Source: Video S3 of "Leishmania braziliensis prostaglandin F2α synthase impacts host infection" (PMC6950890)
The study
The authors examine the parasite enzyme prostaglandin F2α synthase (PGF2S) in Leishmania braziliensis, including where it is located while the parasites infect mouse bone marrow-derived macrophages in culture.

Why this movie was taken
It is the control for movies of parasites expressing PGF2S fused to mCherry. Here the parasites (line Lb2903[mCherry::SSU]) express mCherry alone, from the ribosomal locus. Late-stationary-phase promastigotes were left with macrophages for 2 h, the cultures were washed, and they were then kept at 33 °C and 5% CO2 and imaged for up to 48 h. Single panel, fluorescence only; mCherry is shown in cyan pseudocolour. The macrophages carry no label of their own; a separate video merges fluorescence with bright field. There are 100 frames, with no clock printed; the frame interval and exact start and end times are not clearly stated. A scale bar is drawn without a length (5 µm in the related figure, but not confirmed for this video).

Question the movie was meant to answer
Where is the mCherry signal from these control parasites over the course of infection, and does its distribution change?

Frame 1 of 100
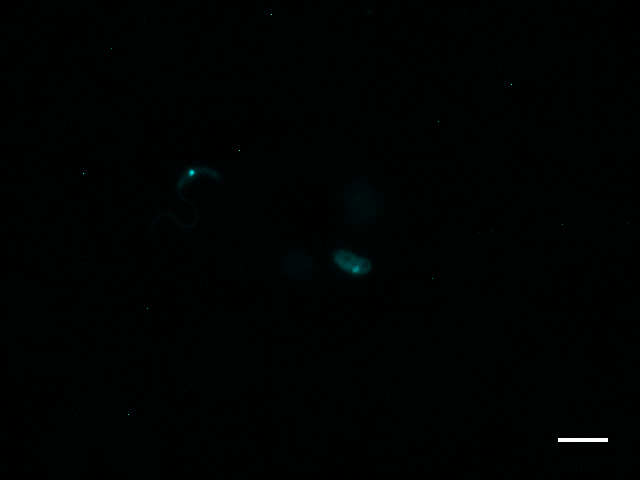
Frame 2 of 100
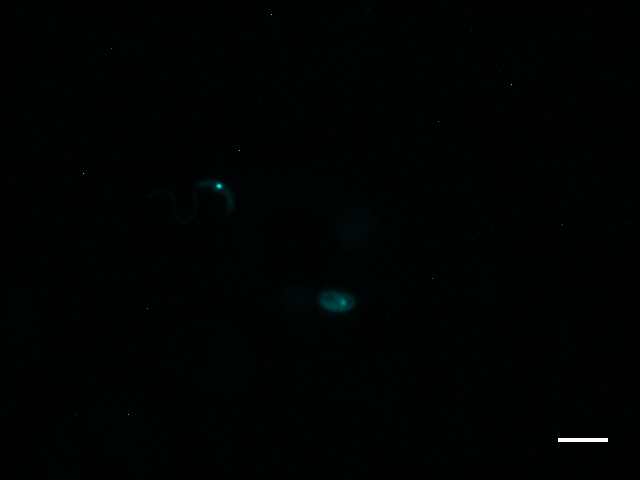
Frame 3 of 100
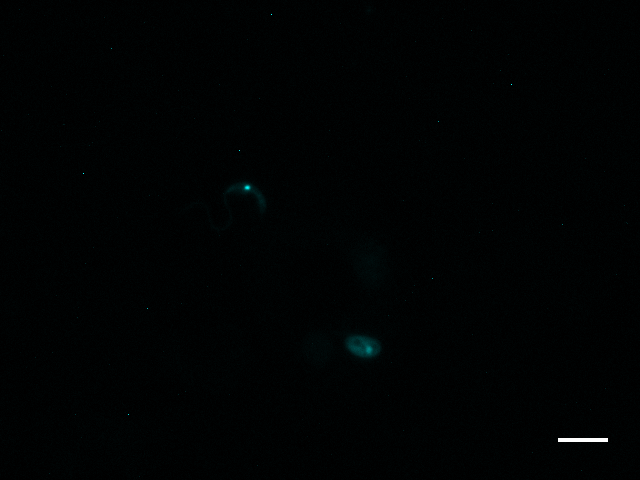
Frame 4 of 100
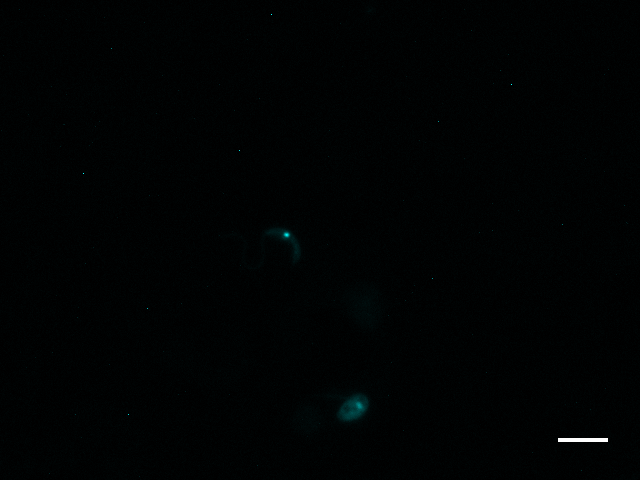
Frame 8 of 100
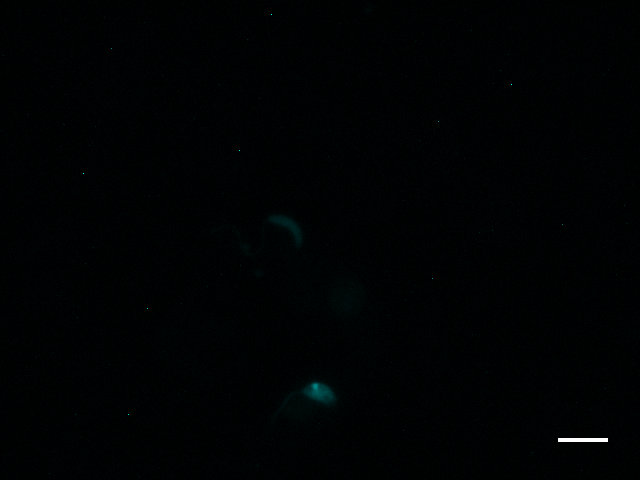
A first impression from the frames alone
A bright mCherry compartment empties in one step while the parasite's cytosol brightens. Seen: the spot is the brightest structure in the field at frame 4 and gone by frame 6 (per the notes, between 4 and 5). The body stays sharp, keeps its arc and becomes more evenly bright (about a quarter brighter in the notes). Loss of focus would not brighten the rest of the cell. Inference: a compartment holding stable mCherry, perhaps lysosomal or endosomal, ruptured or became permeable inside the parasite. Because this is the mCherry-only control, a similar spot in the PGF2S-mCherry movies need not reflect the enzyme. Lysosome rupture inside an internalised Leishmania, just before its shape collapses, would be a notable death or remodelling step. It is one event in one cell, and not all of the spot's signal is recovered in the body.

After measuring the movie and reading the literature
Bright spot empties into a swallowed parasite's body
In one Leishmania parasite inside a macrophage, a very bright pocket of red fluorescent protein vanishes between two consecutive images while the rest of the body becomes about a third brighter for a short time, as if the pocket had spilled into the cell, and the parasite begins to collapse five images later.

This rests on one parasite, and the tests that would name the compartment (lysosomal marker, z-stacks, rapid imaging) cannot be run on these files.

A slender promastigote lies curved inside a large macrophage. Its body is evenly dim except for one spot nine times brighter. The spot is steady for four frames and gone in the fifth. In that interval the rest of the body brightens by about a third, at both ends, without changing length. Total light falls only 10-13%; by my estimate some 70% of the spot's excess reappears in the body. The second parasite, a host blob and the background do not change with it. The observation is confirmed.

The simplest reading is that a closed store of mCherry opened into the cytosol. That it was the lysosome is inference: overexpressed proteins are known to gather there, and it begins near the kinetoplast. A dissolving aggregate would look the same.

Several measurements go against the reading. The body's extra light is gone again within two or three frames. The flagellum brightened at the same step, so focus changed a little. The second parasite, at frames 16-18, shows a partial dimming of its spot with a brighter body, and the spot then returns; rotation can therefore imitate part of the effect, though there the loss was incomplete and reversible.

Five frames later, about 1.5 h if the interval is 18 minutes, the posterior end swells and the cell rounds up. In the PGF2S-fusion movie (Video S1), I measured three spot-bearing parasites. One lost its spot in a step with a body rise of only 5%, within noise, and distorted from about frame 16. One faded gradually with no body rise and kept its shape for at least ten further frames. One kept its spot. So the full event is seen in 1 of 3 losses, and "spot lost, then collapse" in 2 of 3. That is an order in time in a few cells, not a cause. Light damage is untested.

For the source paper the useful point is modest: one construct without the enzyme forms such spots in both parasites followed here, so a bright spot in fusion parasites need not mark the enzyme. The paper shows this cell (Fig. 4; Fig. 5b) but does not mention the spot. The nearest paper I opened (PMC2244715) has accumulation in the lysosome but no release; lysosome opening in trypanosome death is known from an abstract (PMC4560804).

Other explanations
(1) Non-membrane mCherry aggregate or condensate dissolved, about 15%: predicts the same redistribution; no marker to exclude it. (2) Spot left focus or the cell rolled, about 10%. For: flagellum signal rose at the step, and the second parasite shows a reversible partial dimming with a brighter body. Against: near-total loss (ratio 1.4) that does not return in frames 6-9, body length unchanged and area not reduced (532 to 576 px), integrated light at both ends up, sharp outline. (3) Expelled through the flagellar pocket, about 9%: could explain missing light and the faint frame-6 dot; but nothing seen in frame 5, and expulsion does not brighten the body. (4) Coincident spot loss with changed volume, fluorophore environment or synthesis, about 5%. (5) Exposure or scaling, about 1%: references unchanged. On cause, light damage from repeated imaging is untested and as plausible as a physiological step; the neighbour kept its spot under the same light, which does not exclude it.

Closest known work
Nearest opened: PMC2244715, review stating that overexpressed proteins including GFP chimeras accumulate in the Leishmania MVT-lysosome; same likely compartment, but no release into the cytosol. Left as new: one apparent release event inside a macrophage. PMC7002101 (opened): live lysosome markers through the Leishmania cell cycle, tubule versus vesicles; no leakage, no macrophage. PMC3108980 (passages): light-induced lysis of Leishmania preloaded with endocytic photosensitisers; relevant to light damage, uses added dyes. PMC3510153 (passages): mCherry L. major used as parasite load. PMC4560804 (abstract only): APOL1 permeabilises lysosome and mitochondrion in Trypanosoma brucei; nearest death mechanism, other parasite and trigger.

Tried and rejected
Exposure and bleaching: rejected with reference objects. Focus: unlikely as the whole explanation, not fully excluded. Flagellum as a cytosol readout: dominated by focus, not used as evidence. Repeat search in Video S1: first automatic track jumped to a neighbour after frame 6 and was discarded; remeasured from hand-set positions. Result negative for the body rise: cell A integrated body 8408 to 8834 (+5%), having been 6743 one frame earlier; cell B ratio 3.1 to 1.6 over frames 9-14 with body unchanged at 10.5-11.4 thousand. A further Video S1 cell was already without a bright spot in frames 6-10 and collapsed at 11-13, but its loss was not seen cleanly. A left cell (B), spotless by about frame 15, still had its shape at frame 25, ten frames on, so spot fading is not always followed promptly by collapse. A survival comparison was not run: too few cells.

